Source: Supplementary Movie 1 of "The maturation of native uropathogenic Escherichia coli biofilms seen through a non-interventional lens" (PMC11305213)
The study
The authors grow biofilms of uropathogenic E. coli on agar containing a fluorescent tracer and image them live, without fixing or later staining, to follow bacteria and extracellular matrix over time and space.

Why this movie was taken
It is one of three repeat recordings of the clinical strain UPEC12, not mutated in matrix genes, carrying a GFP plasmid. A 10 µl drop of overnight culture was dried on salt-free LB agar with EbbaBiolight 680 and kept at 37 °C in an automated wide-field microscope (1.25x objective), imaged hourly for 72 h. Only part of one colony is in view. Green is GFP in bacteria; red is the tracer, which fluoresces only when bound, here to curli fibres; grey is brightfield. The caption mentions channels shown separately and overlaid; the two frames seen are single-panel overlays, so whether separate channels appear is unsure. The printed clock runs from 0 to 72 h. Scale bar 2 mm.

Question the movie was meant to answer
How are bacteria and curli distributed as the colony develops, and how does this change with time?

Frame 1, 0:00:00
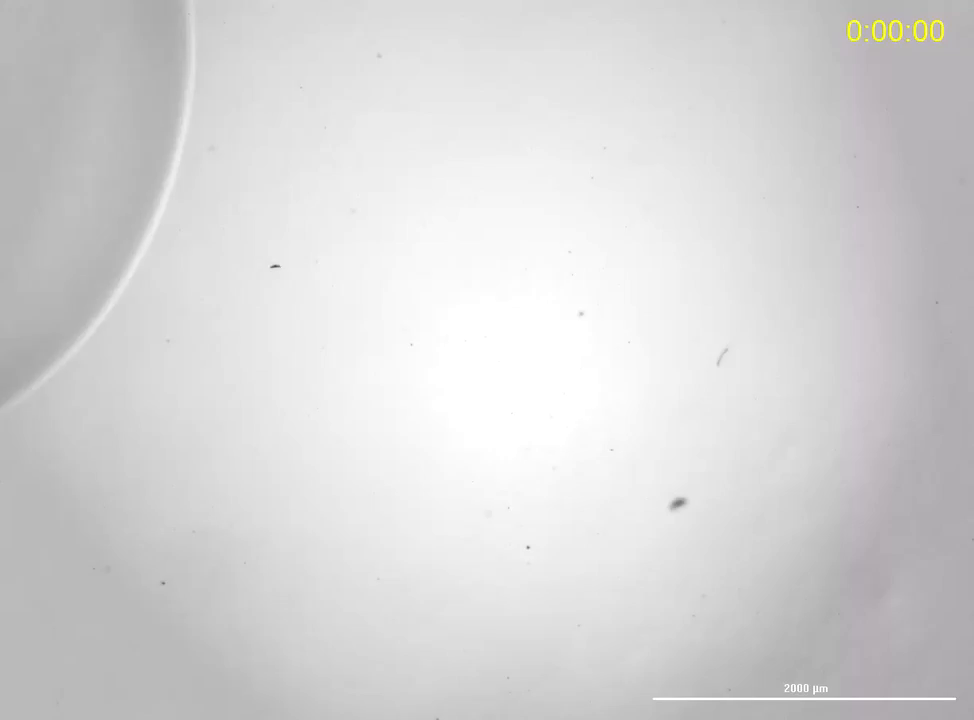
The system is a uropathogenic *E. coli* population about to build a colony biofilm on nutrient agar. The GFP plasmid reports where bacteria accumulate, while the tracer in the agar lights up only when bound to curli, the amyloid fibres that hold cells together. In *E. coli* generally, curli are made when cells slow toward stationary phase: RpoS and CsgD switch on the curli genes, and secreted CsgA subunits polymerise on CsgB at the cell surface. Low salt favours this programme. Many laboratory strains repress it at 37 °C, but some clinical isolates do not, so the movie can show when and where this strain makes matrix as the colony expands and its inner cells run short of nutrients and oxygen.

At time zero, the inoculum is a newly deposited patch, of which one smooth, curved sector is in view, bordering bare agar that offers several millimetres of fresh nutrient. The sharp rim is probably the drop's edge, perhaps enriched in cells carried outward during drying, though refraction alone could produce it. Neither GFP nor curli-bound tracer is evident within the patch. The founding cells are probably too sparse to register at this magnification, and any curli carried over from the overnight culture lies below detection.

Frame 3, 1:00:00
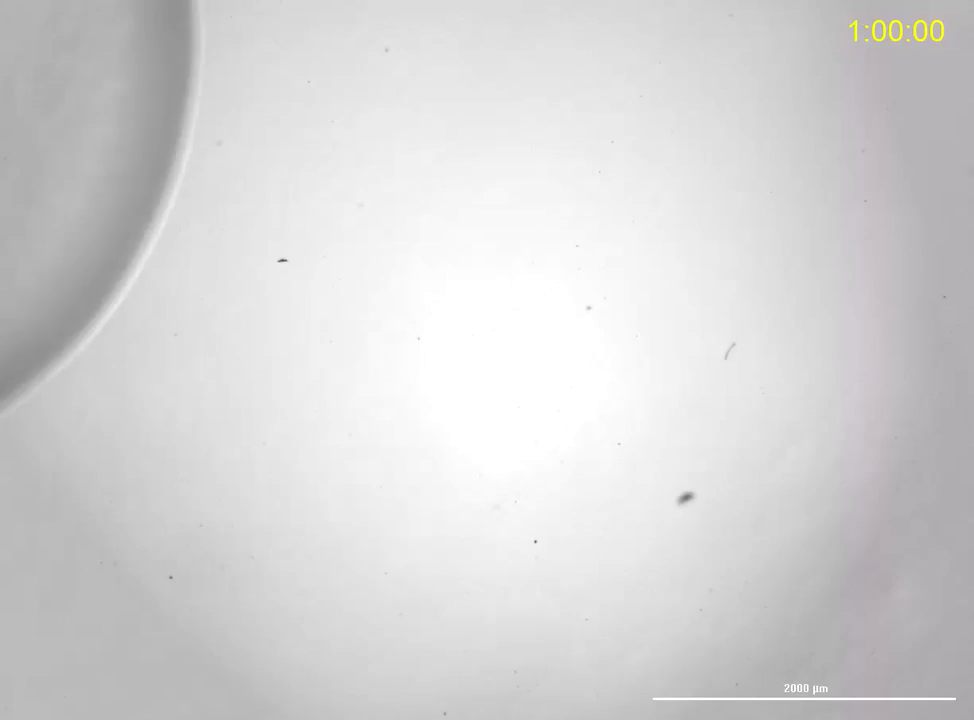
The founding population is probably still leaving lag phase and beginning to divide, without yet pushing outward onto bare agar. Once the small shift of the whole field is discounted, its border has not clearly advanced. What has changed is the margin: a broad dark band, roughly 200–300 µm wide, now lies just inside the rim, where the patch was almost uniformly grey an hour earlier. Brightfield responds to refraction and scattering, so this suggests a steeper or thicker edge profile. Early growth of cells concentrated at the rim during drying could contribute, but an hour allows only a few doublings at best; water redistributing between the patch and the warming agar, or a slight focus change, could produce the same shading.

Neither GFP nor curli-bound tracer is detectable, so the band cannot be assigned to bacteria or matrix. The absence of tracer signal fits cells that still have ample nutrients and little drive to make curli.

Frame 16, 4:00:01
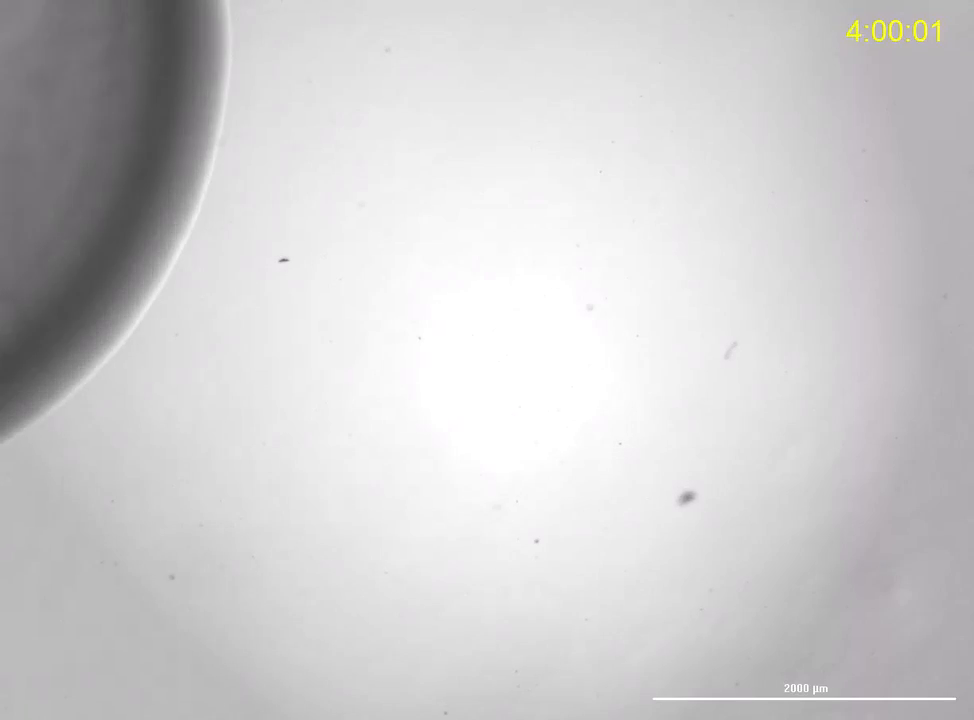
The population has left lag phase and is now both thickening and spreading. Its margin advances about 180 µm onto bare agar in three hours, a fairly steady 60 µm per hour, while debris on the agar stays put, so this is real expansion. Probably cells dividing near the nutrient-rich rim push their neighbours outward, perhaps helped by water drawn from the agar.

The peripheral band darkens fastest in the first hour, then the interior darkens progressively, as expected if multiplying cells scatter more light. The band's persistence makes the earlier alternative of a focus change less likely. Its darkest part stays about 150–200 µm inside the original margin as the rim moves outward, suggesting a thick ring at the old drop edge with a thinner wedge of new growth outside, although the sloping surface also bends light.

GFP is still not evident. The interior's faint tint is not the tracer's hue and soon spreads over bare agar too, so curli production is not established.

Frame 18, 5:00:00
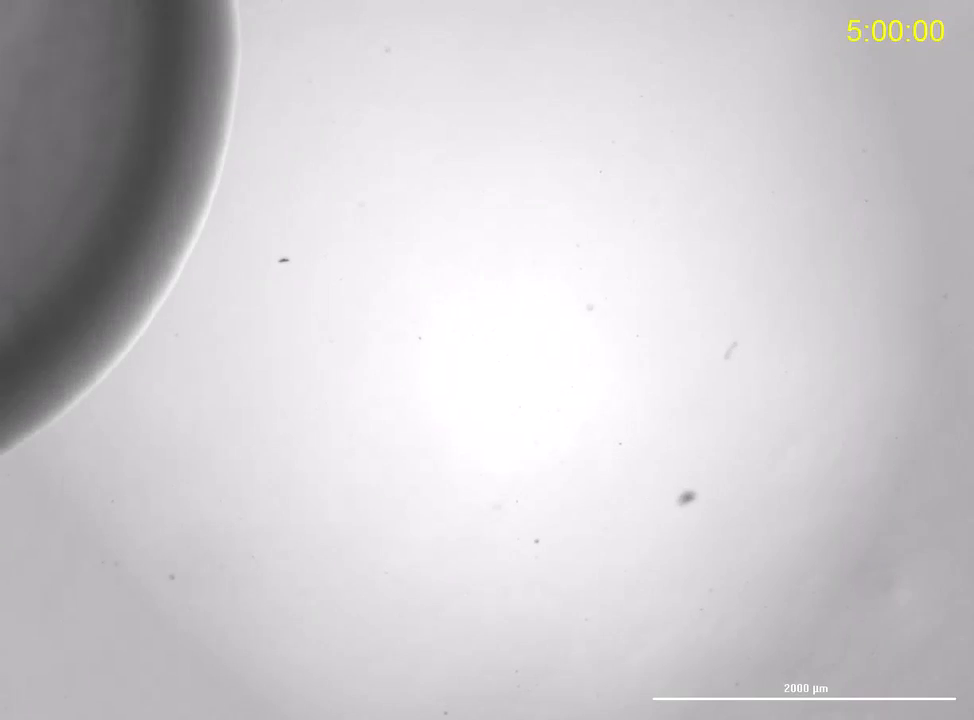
The colony keeps spreading at an unchanged pace: its margin gains about 60 µm of agar in this hour, while nearby debris stays put. If every cell in a patch this wide were dividing and its progeny spread sideways, the rim would race outward and accelerate. A small, steady gain instead suggests that only a narrow marginal belt drives spread, with growth further in going mainly into thickness. That is the usual pattern in *E. coli* colonies, though an hour's data cannot prove it here.

The darkest ring stays near the old drop edge while the paler slope outside it widens by about as much as the rim advances, supporting the idea of a new, thinner apron of cells. The front stays smooth, without the branches or tendrils that swarming can produce.

The interior darkens only slightly. GFP and curli-bound tracer remain undetectable, so cell distribution still has to be inferred from brightfield, and any curli production is below detection.

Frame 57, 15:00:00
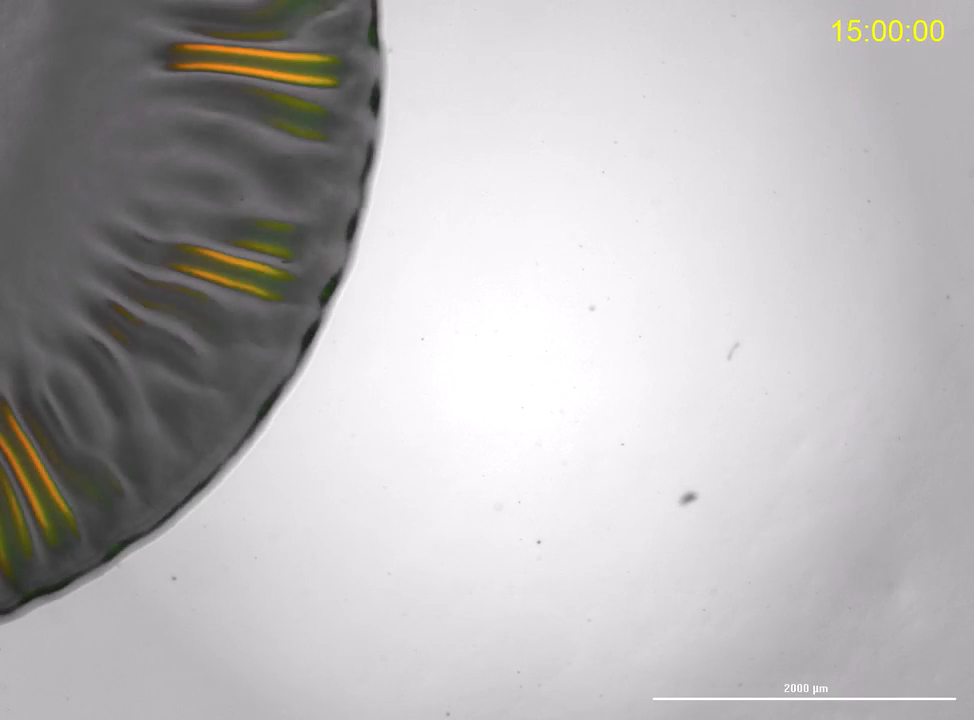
The colony has become a cohesive, buckling biofilm, with curli-bound tracer detectable at 37 °C. Faint radial folds appear by about 10 h and are deep by 14 h, running from just inside the old drop edge almost to the rim while the interior stays smooth. Radial folds imply compression around the circumference: matrix-bound cells keep growing while friction with the agar restrains the sheet.

Tracer and GFP are absent at 13 h, present at 14 h and much brighter an hour later, overlapping as paired lines along a few folds, with GFP relatively stronger at their outer ends and traces at the rim. So abrupt an onset probably includes signal crossing the display's threshold as folds stack cells and fibres. The order therefore does not show that the sheet folded without curli; sparse curli may already have stiffened it. Cellulose may help too: in other E. coli, well-defined wrinkle patterns need both fibres (PMC13432020). Bright ridges need not mean locally induced curli genes.

The steady spread noted earlier did not last: from about 9 h the margin accelerates, holding about 135–145 µm per hour from 10 to 14 h while the folds form, then easing to about 110. Matrix drawing in water may contribute to the surge.

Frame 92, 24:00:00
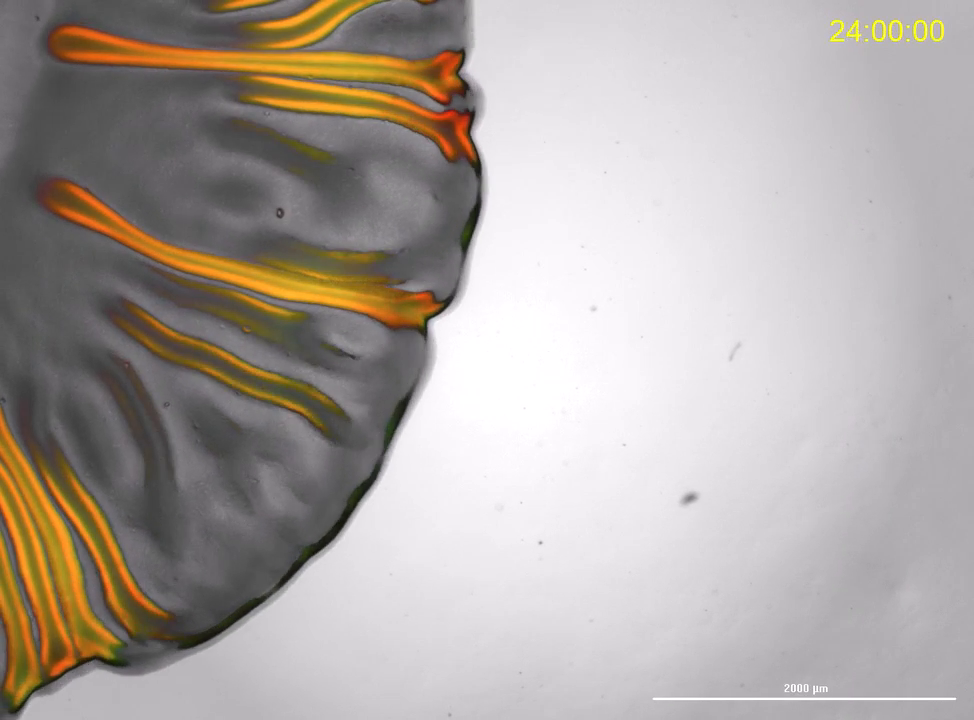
The biofilm is now concentrating its compression into a few dominant radial ridges. These lengthen fastest before 17 h, reaching the rim; their inner tips advance roughly 800 µm toward the centre and then stop at about 22 h, while several weaker folds stay faint or flatten. A deepening fold probably relieves stress in the neighbouring sheet. The paired lines join at their outer ends and partly fill in, suggesting they are the flanks of a single ridge that is narrowing and steepening.

Spread slows, averaging about 85 µm per hour over these nine hours and about 65 by their end, and the smooth rim becomes scalloped: ridge ends fork at notches, while the sheet between them bulges outward. Stiff ridges may be holding the margin back: it gains only about 60 µm per hour at the strongest upper ridge, against 80–95 along much of the sheet between ridges.

Curli-bound tracer now outweighs GFP at the inner tips and, reversing the earlier pattern, at the forked outer ends. Matrix may be accumulating there as growth slows, or low oxygen may limit GFP maturation. Cells clearly occupy the dim sheet between ridges, so the bright tracks partly report thickness rather than exclusive sites of bacteria or curli.

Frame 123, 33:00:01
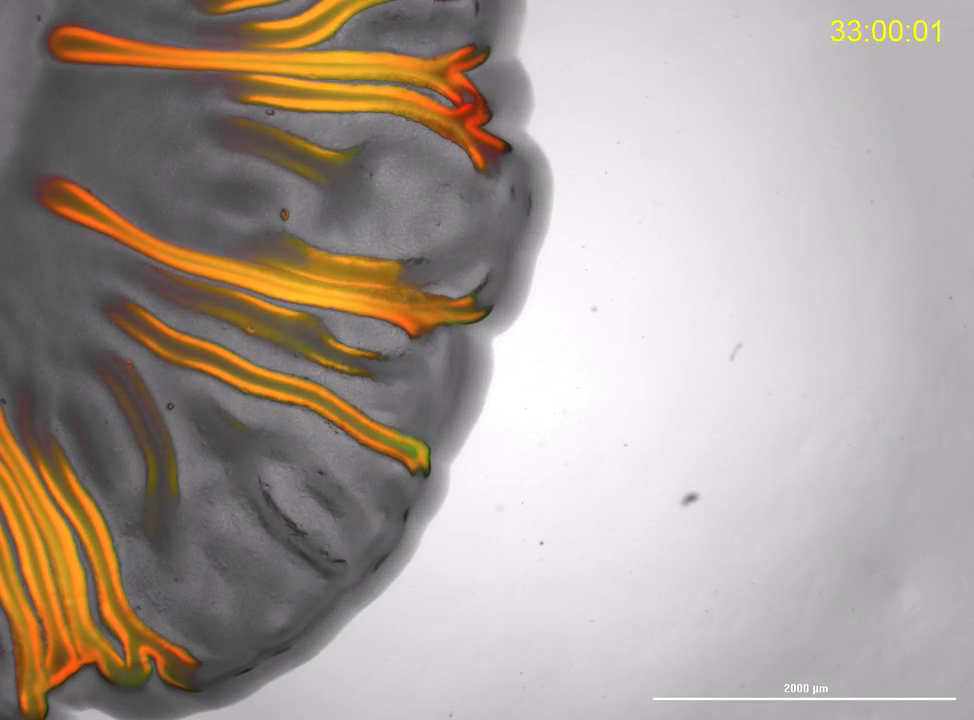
The biofilm is now relaying compression outward: established ridges keep their inner tips, but one weak ridge nearer the lower rim lengthens by roughly 600 µm, mostly before about 28 h, and meets the margin. Because it arrives with GFP strongest at its end while the older length shifts toward curli-bound tracer, cells probably stack first and amyloid accumulates later, supporting matrix build-up with age, although limited oxygen could still dim GFP in older parts.

Outer ends of neighbouring ridges extend and fork until branches meet in a tracer-rich network, so radial folds begin to share load sideways. Between ridges, a crease sharpens without detectable tracer, repeating the earlier order of folding before fluorescence.

Spread slows again, to about 45–50 µm per hour. The dark, steep edge gives way to a broad, pale apron beyond the ridge ends, probably a thinner layer of younger cells not yet buckled. Its rim is slightly indented where the newly arrived ridge meets it, consistent with ridges restraining the margin.

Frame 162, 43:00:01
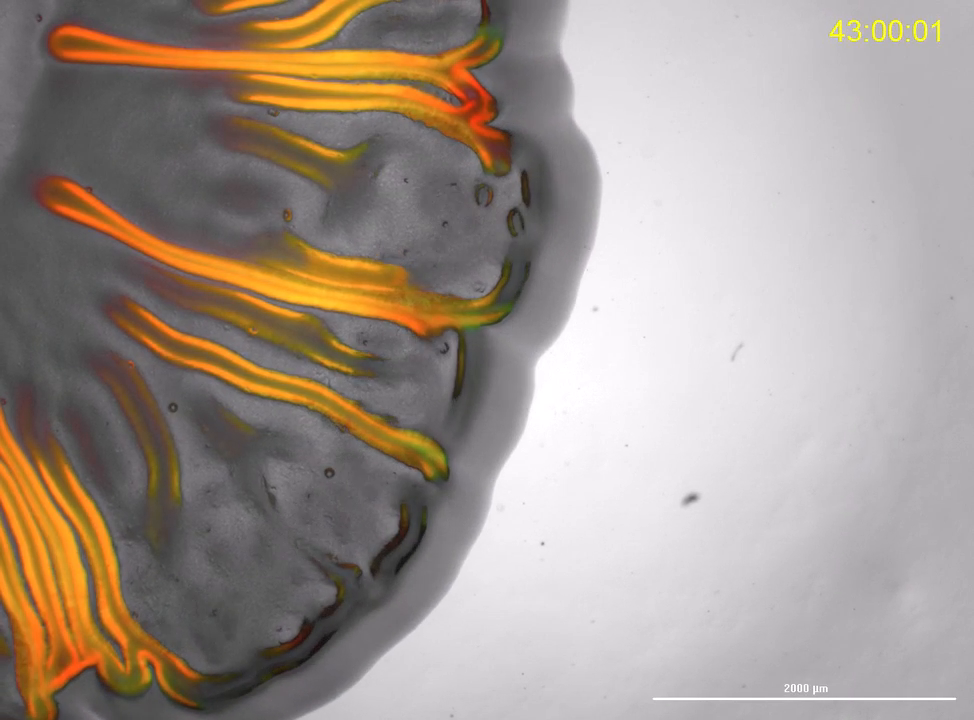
The biofilm is now folding along its rim as well as across it, so the main compression near the edge has probably turned from circumferential to radial. Short arcs parallel to the margin appear between ridge ends, darkening first in brightfield and gaining weak signal mostly after 36–38 h. Small loop-shaped buckles also form, and an outer branch of the central ridge curves along the same belt. After 41 h the belt slips outward at about 12–15 µm per hour, two to three times faster than just before, and its arcs deepen and extend, while inner ridge tips and debris on the agar stay still. The rim keeps advancing at about 30 µm per hour, so this is probably a local release of stress in the sheet behind the belt rather than faster growth. The apron widens yet stays smooth and without detectable signal, consistent with thin growth that has not buckled.

Several lower arcs carry curli-bound tracer before clear GFP, weakening the earlier idea that cells always stack before amyloid; older matrix-rich sheet may be what buckles here. The crease noted at 33 h gradually weakens, with signal only near its outer end, so it was not becoming a full radial ridge. Established ridges keep their inner tips, suggesting the older pattern is mechanically set.

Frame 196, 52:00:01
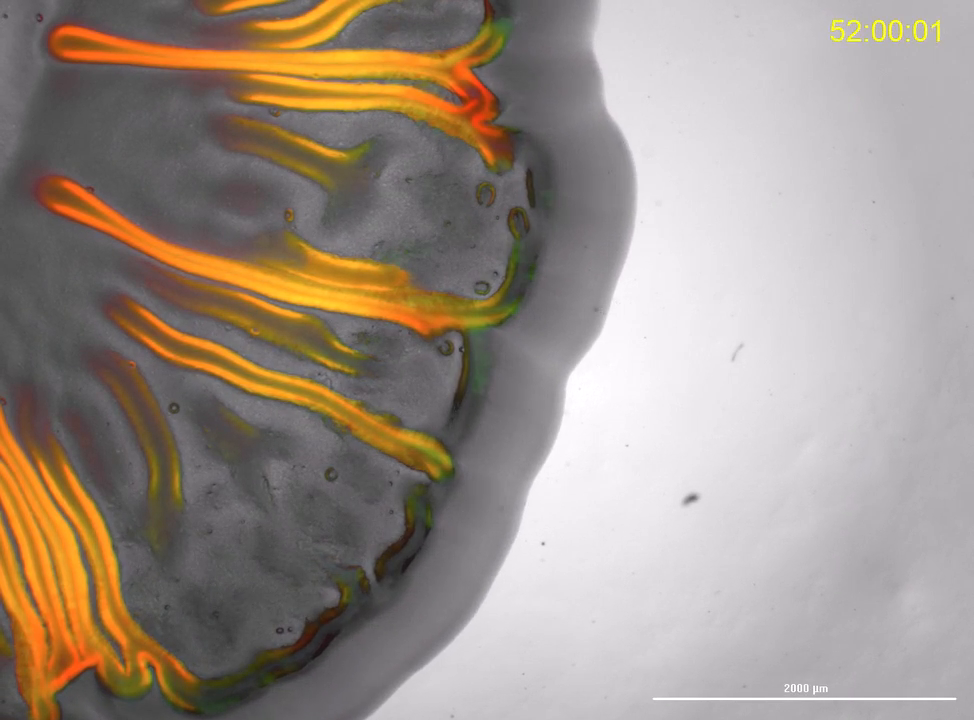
The biofilm has largely stopped rearranging its folded core while its apron keeps growing. Established ridges keep their course and inner tips. The fold belt's outward slip ends by about 45 h, after only another 20–25 µm, whereas the rim gains 220–240 µm over the nine hours, or roughly 25 µm per hour. Almost all new spread therefore comes from the apron, which still has no folds. If the slip released stress behind the belt, little push was left afterwards; dense matrix and nutrient depletion probably hold the core in place.

Along the belt, GFP rises gradually: the central ridge's curved branch links with a loop-shaped buckle, and the lower arcs gain GFP alongside their existing curli-bound tracer. Diffuse GFP also emerges at the apron's base, just outside one rim-parallel arc, by about 46 h, without matching tracer. Cells may be thickening there before much curli accumulates, though better oxygen for GFP maturation or local tracer depletion could contribute. Faint GFP flecks in the flat sheet are near detection.

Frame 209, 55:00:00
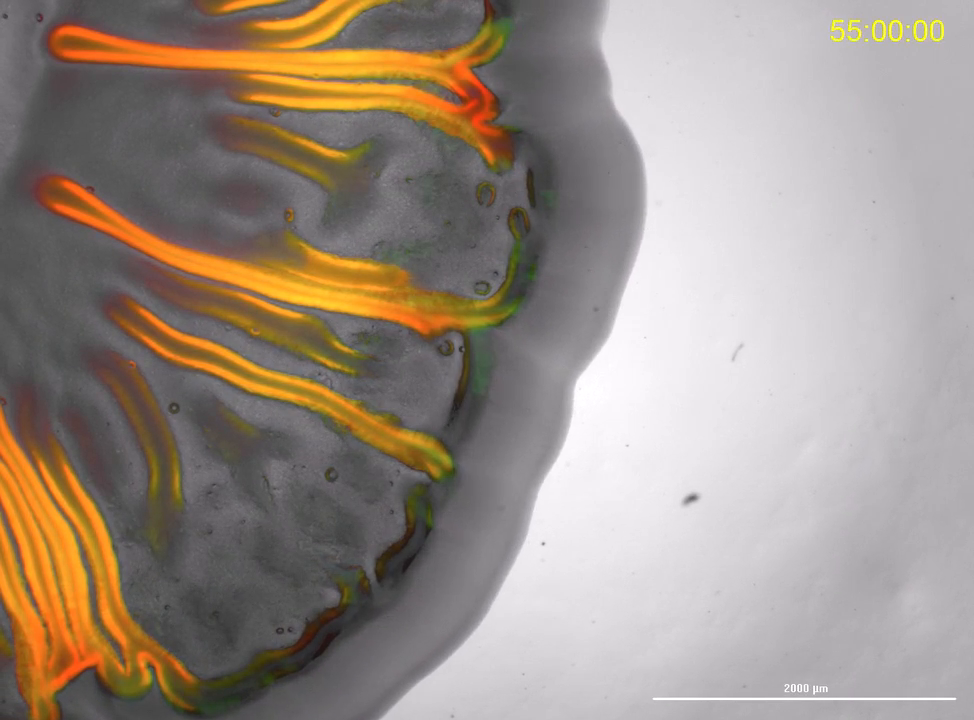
The biofilm continues in the same two-part state: the folded core is effectively locked while the apron creeps onto fresh agar. The rim gains about 55–65 µm in three hours, or roughly 20 µm per hour, slightly slower than before, while the ridges and fold belt keep their positions. Bulges and notches advance by similar amounts, so the scalloped outline is probably now mostly inherited from earlier growth rather than being deepened by ridges still holding the margin back.

The main change is modest: GFP flecks in the flat sheet above the central ridge, near detection at 52 h, become clearer, and the diffuse GFP outside the rim-parallel arc persists and strengthens slightly. Neither gains obvious curli-bound tracer. Bacteria are therefore becoming detectable away from tall folds, perhaps through slow local thickening or GFP accumulating in slow-growing, better-oxygenated cells. The missing tracer could mean little curli there, or fibres below detection.

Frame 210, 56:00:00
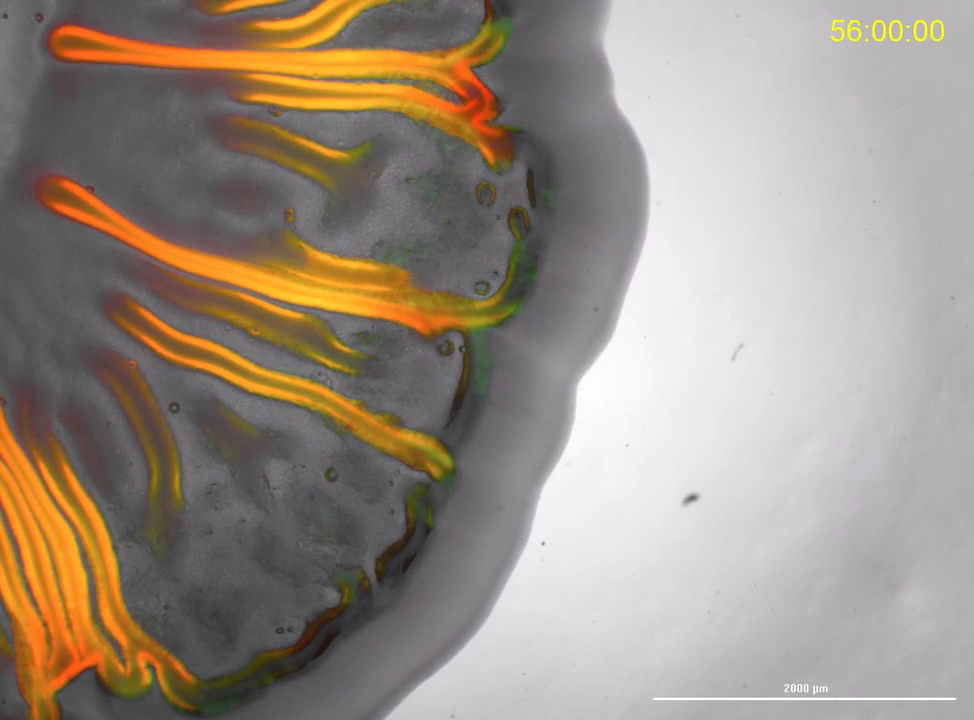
The biofilm barely changes in this hour, so its two-part state persists: thin marginal growth adds roughly 20 µm of apron, much the same at bulges and notches, while ridges, loop-shaped buckles and rim-parallel arcs hold their places. The apron widens by about as much as the rim advances and stays smooth and without detectable signal, so its new cells are probably spreading without enough compression, or enough adhesive matrix, to buckle.

The diffuse GFP patch just outside the rim-parallel arc may be slightly stronger, still without matching curli-bound tracer, but a one-hour difference this small is close to frame-to-frame variation. If it is real, it fits slow cell accumulation or GFP maturation at the base of the apron. The curli-rich ridges show no clear shift in their balance of tracer and GFP, which suggests that any further matrix build-up there is now slow on an hourly scale.

